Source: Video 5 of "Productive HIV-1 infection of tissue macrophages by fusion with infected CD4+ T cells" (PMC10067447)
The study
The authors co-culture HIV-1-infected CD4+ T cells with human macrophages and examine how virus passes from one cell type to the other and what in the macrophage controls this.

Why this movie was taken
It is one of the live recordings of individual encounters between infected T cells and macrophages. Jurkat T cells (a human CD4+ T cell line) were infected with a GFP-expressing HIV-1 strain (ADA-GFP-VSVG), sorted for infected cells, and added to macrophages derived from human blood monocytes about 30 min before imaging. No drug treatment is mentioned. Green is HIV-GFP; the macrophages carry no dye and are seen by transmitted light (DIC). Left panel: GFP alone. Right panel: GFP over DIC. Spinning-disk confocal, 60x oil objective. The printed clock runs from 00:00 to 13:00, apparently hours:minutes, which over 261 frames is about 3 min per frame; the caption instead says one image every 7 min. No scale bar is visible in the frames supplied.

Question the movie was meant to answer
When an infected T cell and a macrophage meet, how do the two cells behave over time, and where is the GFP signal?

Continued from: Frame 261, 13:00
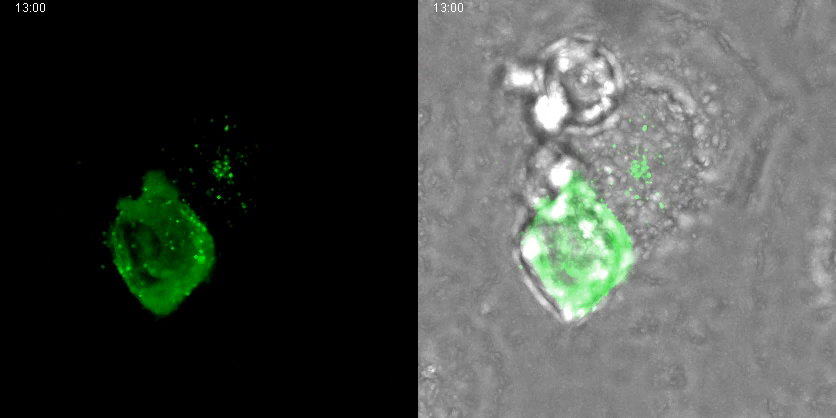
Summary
Infected Jurkat T cells express HIV-GFP as diffuse cytoplasmic signal and as dense puncta, probably viral protein or particles at the surface. From 00:00 one T cell repeatedly contacts a granular macrophage, reversing its front and rear. Its leading lobes are smooth, while puncta tend to gather at the rear, as in a uropod, and disperse when it rounds up. Small puncta appear between the cells by about 01:00 and trail along the macrophage's edge at 02:12. The T cell crosses the macrophage from 03:24 to 04:12, leaving a cluster of puncta in its wake from 03:57. At 05:18–05:27 a puncta-rich pole narrows to a thin process and leaves a bright clump on the macrophage. After about 06:00 the number of resolvable deposited puncta no longer clearly rises, despite hours of further contact. At 08:00–08:24 the T cell lies over the macrophage, but by 08:30 they are separate. Further incursions follow at 10:54, 11:21–12:00 and 12:48. The macrophage flattens and spreads, and keeps a discrete cluster of puncta at 13:00, consistent with transfer of particles or membrane fragments. The T cell remains motile and clearly GFP-positive, although about a third dimmer than at the start. Beside them, weakly labelled cells die and lose their diffuse GFP (02:15–02:18, 12:51–13:00), and a GFP-negative cell, probably Jurkat, divides (10:48–10:51).

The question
The movie answers this partly. It shows clearly that contact is repeated and dynamic: the T cell probes, crosses and withdraws without lasting engulfment (04:12, 05:27, 08:30, 13:00). Diffuse GFP stays in the T cell, and puncta occur both on it and over the macrophage, where they persist when it moves off (04:45, 11:12, 13:00). Fusion did not occur in any detectable form: in a companion recording of the same system, fusion fills a whole macrophage with diffuse GFP within one three-minute clock step, at a level well above the dim cells that are easily seen here, and this macrophage stays dark throughout. In other work, infected T cells do fuse with macrophages (PMC6867896, PMC9182568), so this pair shows an alternative outcome, prolonged contact with transfer of puncta. The movie cannot show whether the puncta are inside, intact virus or infectious. One encounter says nothing about how often each outcome occurs.

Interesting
1. Puncta are deposited as the T cell moves and retracts its rear (03:57, 05:18–05:27). A shedding uropod could spread virus without a stable synapse. Gag concentrates in uropods of polarised T cells (PMC2965768), and migrating infected T cells in gels leave trails of Gag puncta and transfer particles in brief contacts (PMC4690882). The deposition is seen, the mechanism a guess. Label a uropod marker, such as PSGL-1, with Gag and membrane, and perturb polarity.

2. Deposited puncta end as a cluster over the macrophage's granular body (13:00). Macrophages can capture particles through Siglec-1 and gather them in virus-containing compartments without being infected (PMC5298340). Retention is likely, uptake uncertain. Use 3D imaging with surface-only antibody against Env or T-cell membrane proteins, then test for reverse transcription and new Gag.

3. The infected T cells contain a deformable, GFP-poor compartment (04:45, 13:00), probably the nucleus. In the companion recording the fused macrophage's diffuse GFP also leaves dark, nucleus-shaped areas, so this GFP appears to be kept out of nuclei, as expected if it is attached to Gag. Confidence is moderate. A nuclear dye and the construct map would decide.

